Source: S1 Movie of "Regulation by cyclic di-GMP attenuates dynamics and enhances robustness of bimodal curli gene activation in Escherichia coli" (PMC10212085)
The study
The authors use a GFP reporter to follow expression of the curli (biofilm matrix fibre) operon csgBAC in single Escherichia coli cells, and test what enzymes that make or degrade the second messenger c-di-GMP do in it.

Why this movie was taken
It compares wild type with strains lacking one diguanylate cyclase (an enzyme making c-di-GMP). Three panels, labelled in the frames: WT (left), dgcE knockout (middle), dgcM knockout (right). Cells grow at 30°C in a mother machine, a microfluidic chip with narrow traps (about 1 µm wide) fed from a supply channel. They were loaded from overnight cultures, grown for 4 h in fresh tryptone broth, then switched to conditioned broth (already used by a batch culture) to mimic nutrient depletion. Green is stable GFP transcribed with csgBAC; cells without GFP signal are not shown by another marker. The printed clock runs from -3 to 21 hours; 0 is probably the medium switch, as in the paper's figures. No scale bar.

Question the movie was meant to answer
How does curli reporter signal in individual cells change over time and across the medium switch, and does it differ between the three strains?

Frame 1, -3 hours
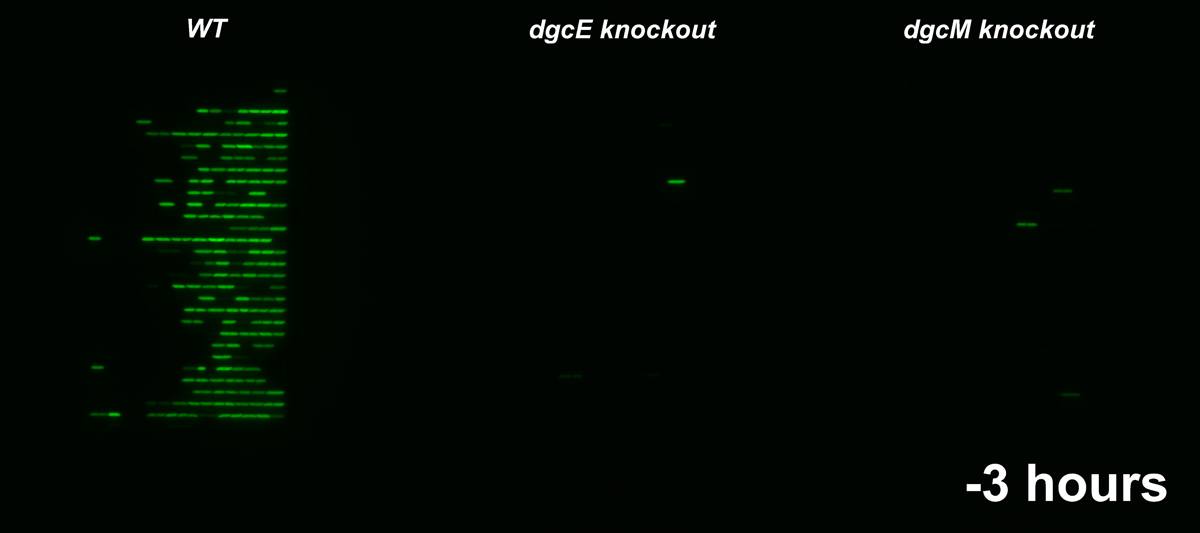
Each narrow trap holds a single file of *E. coli*, fed by diffusion from the supply channel, with daughters of dividing cells pushed toward the open end. Curli genes are normally silent in fast growth and switch on as nutrients run out. From other work, the stationary-phase sigma factor RpoS supports expression of the regulator CsgD, which activates csgBAC. c-di-GMP made largely by DgcE relieves PdeR's inhibition of DgcM and MlrA, and DgcM, also acting by direct contact, helps MlrA turn on csgD. The experiment asks whether single cells reactivate this pathway after growth and a switch to depleted medium, and what losing either cyclase costs.

About an hour into fresh broth, if 0 is the switch, wild-type cells still carry the reporter made in the overnight culture. Because the GFP is stable and lost mainly by dilution through growth, this signal probably records past rather than current transcription. Most files contain bright cells, but neighbours differ strongly, and dim cells or dark gaps interrupt them; the gaps are probably curli-off cells, though empty space cannot be excluded. Only a few cells are positive in each knockout, one dgcE cell brightly, so activation there seems rare rather than impossible, assuming the traps are similarly loaded.

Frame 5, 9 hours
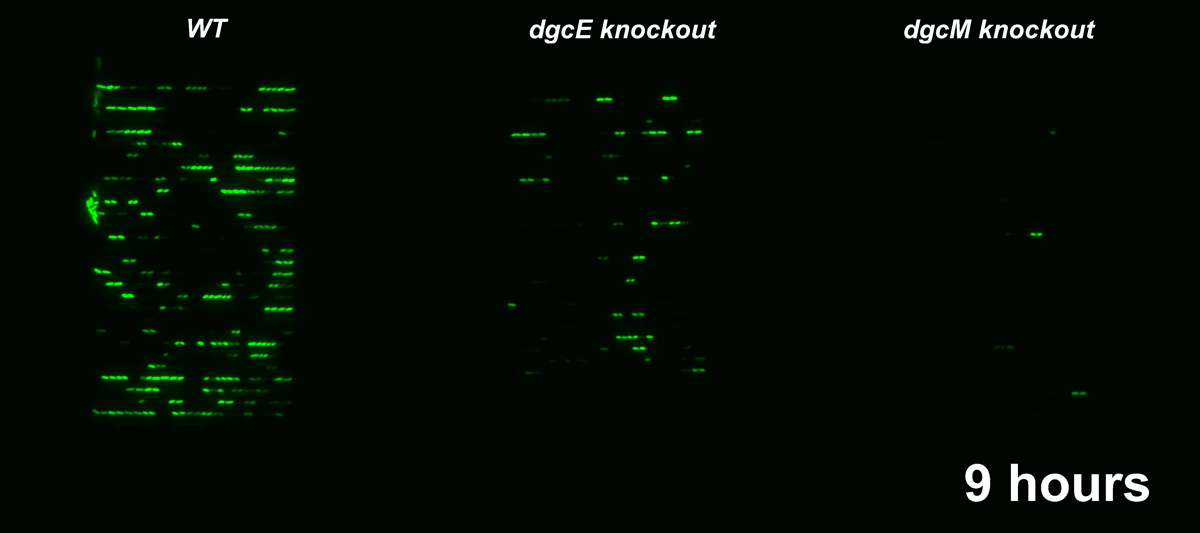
Growth has erased the overnight curli signal, and depletion has then switched the operon on anew in scattered wild-type cells. By 0 hours the wild-type files fill their traps and their displayed signal has fallen at least twenty-fold, to just above background. Stable GFP is lost mainly by dilution, so this fits several doublings with csgBAC off. The signal sinks further by 3 hours, when only one faint cell stands out: activation lags the probable switch by more than three hours. At 6 hours single cells and short runs are lit in many traps, filling about 6% of trap length, and by 9 hours about 28%. The light at 9 hours is therefore new. Unlit stretches at 6 hours hold faint continuous files, so the gaps are curli-off cells rather than empty space.

Positive cells often sit in runs of two to six, probably sisters that inherited the on state or switched before dividing. They are about a quarter shorter than at -3 hours, as expected when nutrients limit growth.

The dgcE knockout has about a dozen weak positives at 6 hours and many by 9, some as bright as wild type, so my "rare" reading no longer fits it. Losing DgcE seems to lower the chance of switching on, or delay it, more than it limits output; other cyclases may sometimes relieve PdeR's inhibition. The dgcM knockout has one faint cell at 6 hours and a few positives at 9, consistent with DgcM's direct support of MlrA. Fewer knockout traps are visibly occupied, at least 17 and 12 against about 30, which explains only part of the difference.

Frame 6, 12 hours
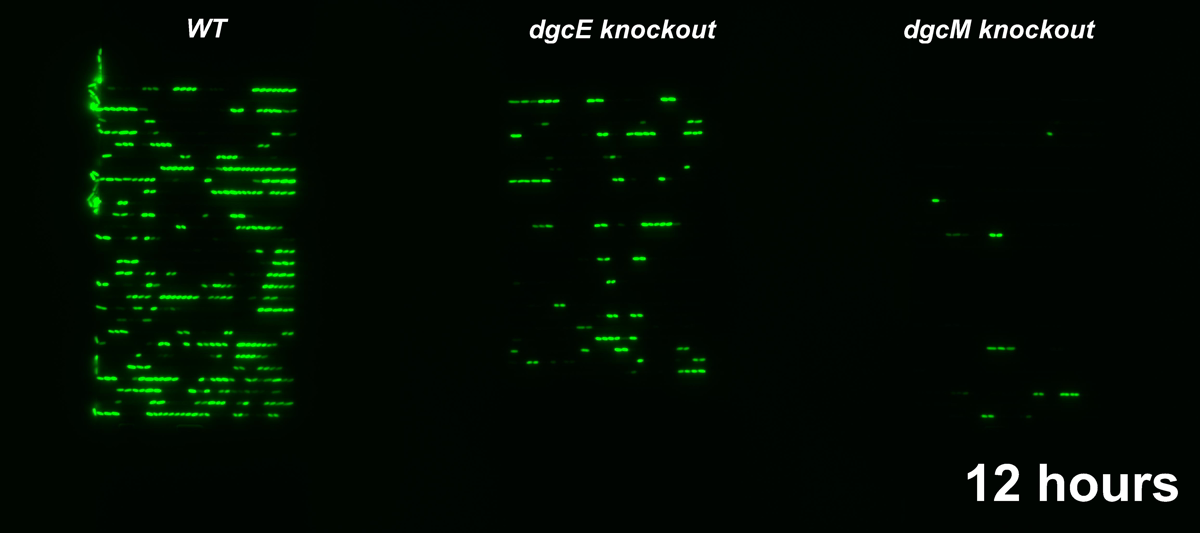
Curli expression is still spreading through wild-type cells while growth slows but continues. Cells that were dim at 9 hours are now bright, and pairs have appeared in formerly dark stretches, so lit cells fill about 37% of trap length instead of 28%. Growth alone would dilute stable GFP, so brightening means csgBAC is being transcribed now. Bright runs persist as they are pushed toward the trap mouths, and I see no clear switching off, although stable GFP would hide a recent shutdown. Runs gain cells partly by division and partly as dim neighbours light up. The spacing between cells in a run has not shrunk since 9 hours, so division is keeping pace with elongation at the shorter cell length. More positive cells now cluster outside the mouths; curli may help them stick there, but this is a guess.

The dgcE knockout also brightens and recruits cells, but remains sparser than wild type. In the dgcM knockout, a faint group has become bright and a few new positives have appeared. DgcM therefore seems to raise the probability of activation strongly without being strictly required: MlrA can probably sometimes activate csgD without it.

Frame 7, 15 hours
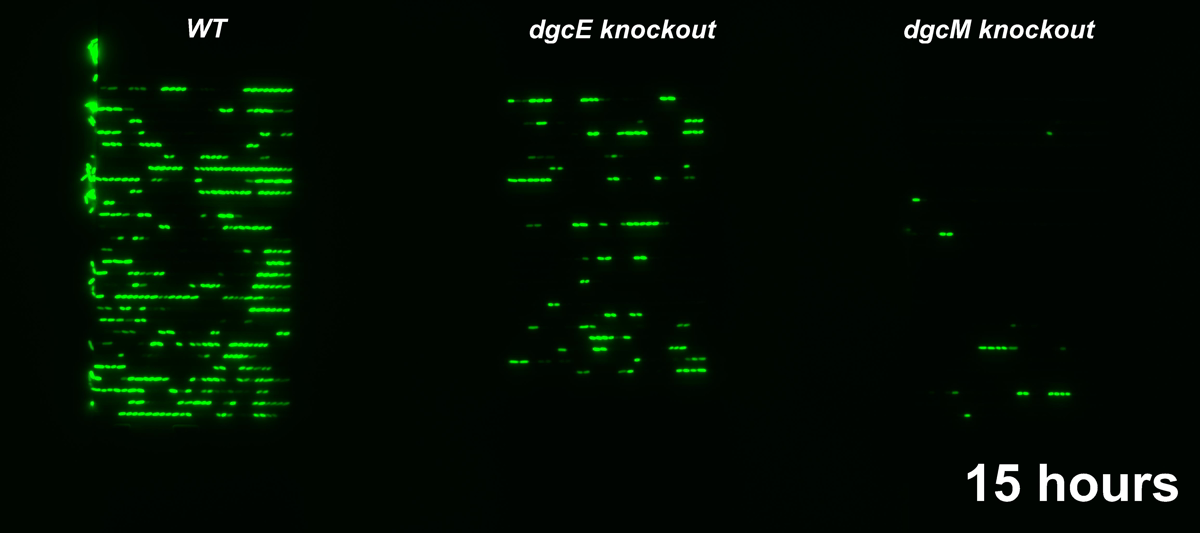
Wild-type cells are still switching on curli one lineage at a time, about 15 hours after the probable medium switch, rather than in unison. Dim pairs near the trap mouths have become bright short runs, and a gap between two bright runs has partly filled with lit cells while the outer run kept its length. That filling reflects new csgBAC transcription rather than growth. The neighbours probably share ancestry, with late sisters crossing the CsgD activation threshold, though the movie cannot show this.

Growth now differs between traps: many files have advanced by only one or two cell lengths, whereas a few moved several and pushed bright cells out. Some of these vanished, so my guess that curli holds cells at the mouths is at best partly right.

The dgcE knockout gains a few faint or newly bright pairs. The dgcM knockout gains only isolated ones, and one bright pair travels about eight cell lengths toward its trap mouth, so at least that file's rarity of expression is not explained by failure to grow.

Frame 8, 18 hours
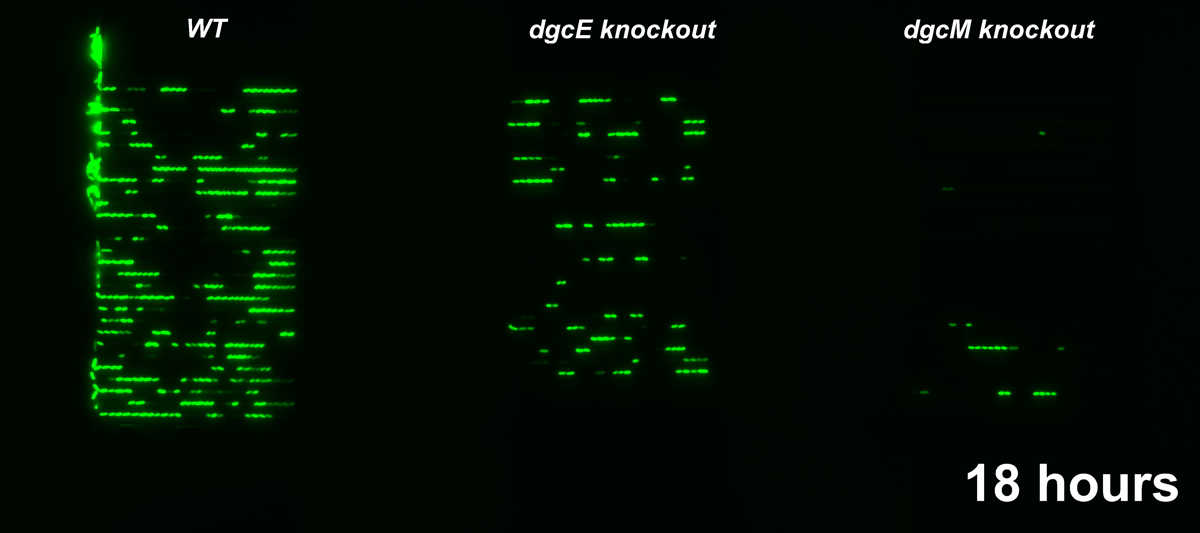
Wild-type cells are now mostly raising expression within lineages already on, with little new recruitment: lit cells fill about 40% of trap length, as at 15 hours. Dim cells inside mixed runs have caught up with bright neighbours, and one gap between two runs has filled, so csgBAC is still being transcribed. Most runs shift by only about a cell length. At several closed ends the opposite happens: the innermost cells dim by roughly a quarter as their tails gain small cells, so growth is probably diluting GFP where transcription has eased. Runs a few cells further out stay bright and the dim cells remain sharp, which argues against focus as the cause.

Ejected wild-type cells have built larger bright clumps outside several mouths, reviving the idea that curli holds them there. The dgcE knockout has also lost bright cells from a mouth without visible clumps.

In the dgcE knockout, two faint groups have become bright runs, consistent with delayed or rarer activation rather than failed output. The dgcM knockout adds one pair and a faint cell or two, while several positives disappear. Stable GFP should not fade this fast, so growth probably pushed them out, and rare activation barely replaces them.

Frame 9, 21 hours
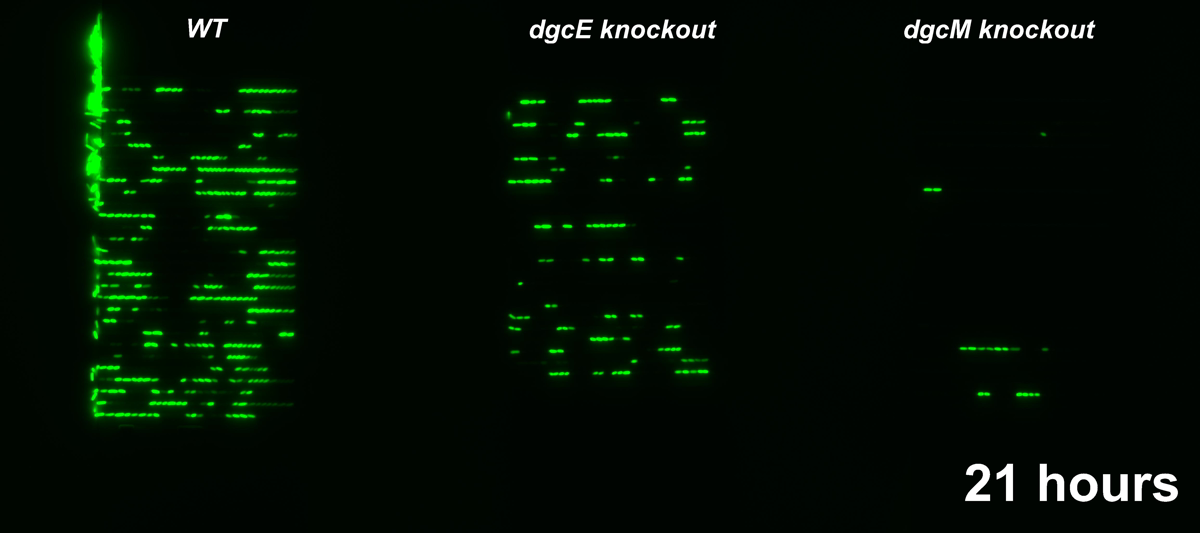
Wild-type cells hold a largely stable split between curli-on and curli-off lineages, 21 hours after the probable switch, but on-lineages at the closed ends are losing their signal. Most runs keep their membership and move less than a cell length, although a few files still advance by several. A few dim cells brighten and a few new positives appear near one mouth, showing csgBAC still active there. At most closed ends that were lit, the innermost cells fade by about another quarter, and in several traps the dim tail gains small cells. Stable GFP fades this way when cells keep dividing while making less of it, so curli transcription has probably dropped there; photobleaching alone should not spare the neighbours. One closed-end pair stays bright, so depth in the trap does not decide the outcome by itself.

Outside the mouths, wild-type clumps have merged into an almost continuous band. Ejected cells, growth in place and captured drifting cells could all feed it; curli adhesion is plausible but untested here.

The dgcE knockout still adds or brightens a few cells, and one lit cell lingers outside a mouth. In the dgcM knockout, a faint pair has become bright, while other positives have disappeared, probably expelled as files advanced. Expression thus ends sparser without DgcE and rare without DgcM, yet individual cells in both can become bright, suggesting that these cyclases mainly set activation probability.

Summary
*E. coli* activates curli as nutrients run out: RpoS supports CsgD production, and CsgD turns on csgBAC. From other work, c-di-GMP made largely by DgcE relieves PdeR's inhibition of DgcM and MlrA, and DgcM helps MlrA activate csgD [PMC5052742]. At -3 hours, many wild-type cells still carried GFP, probably made in the overnight culture, while positives were rare in both knockouts. By 0 hours growth had filled the traps and diluted this signal at least twenty-fold, and at 3 hours essentially all cells were dark. New expression appeared in scattered wild-type cells by 6 hours, and by 9 hours curli-on and curli-off lineages were distinct. From 9 to 15 hours, bright runs gained cells and some dark stretches lit up. By 15-21 hours lit cells held about 40% of wild-type trap length; recruitment and growth slowed, closed-end cells dimmed, and ejected cells formed a band outside the traps. The dgcE knockout followed a sparser, weaker-starting version of this course. The dgcM knockout produced only a few bright lineages. Stable GFP records past transcription, so shutdown shows only where cells keep growing.

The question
The movie answers it largely, without replication. Across the switch, the overnight signal is gone by 0 hours, nothing restarts by 3 hours, and reactivation begins between 3 and 6 hours in wild type and dgcE; dgcM has one faint cell at 6 hours. Wild-type lit length rises from about 6% (6 hours) through 28% (9) and 37% (12) to a plateau near 40%. By 21 hours the knockouts reach roughly a fifth to a quarter (dgcE) and about 5% (dgcM) of the length of their visibly occupied traps. Fewer knockout traps appear loaded, so raw numbers of lit cells exaggerate the difference, but loading does not explain it away. Individual knockout cells can nevertheless become bright, so both losses seem mainly to reduce the chance of activation. Without a marker for all cells these fractions are approximate. Variation matters: in a separate wild-type run from the same study (S3 Movie), far fewer cells were lit at 9 hours.

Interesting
1. Positive cells form contiguous runs, and late cells often light beside them (9-18 hours). The on state, or a tendency toward it, may be inherited; shared local nutrients could also explain this, though cells at the same depth in different traps differ. I am moderately confident. Track lineages with a constitutive second marker and compare sisters with unrelated neighbours.

2. The dgcE knockout is almost dark at -3 hours but activates many cells from 6-9 hours; in batch culture, losing DgcE or DgcM nearly abolishes expression [PMC12713406]. In the study's S3 Movie, a strain lacking DgcE and DgcM but also PdeR and PdeH activates widely, and in batch a dgcM pdeR double mutant is weaker but still bimodal [PMC12713406]. These cyclases may thus mainly lift PdeR's block rather than create the on/off split. Confidence is moderate. Compare dgcE pdeR and dgcM pdeR double mutants side by side in the device, and delete other cyclases in the dgcE strain.

3. Wild-type cells at the closed ends dim by about a quarter every three hours from 15 hours while adding small cells, and neighbours further out stay bright. Curli transcription may ease where growth persists. Confidence is moderate. Use an unstable GFP and a growth marker.

4. Wild-type cells build a dense band outside the traps by 21 hours; the knockouts in this movie show almost none. Curli may hold ejected cells there, but fewer labelled cells alone could explain the difference. My confidence is low. Compare a csgA deletion retaining the reporter, with all cells labelled.

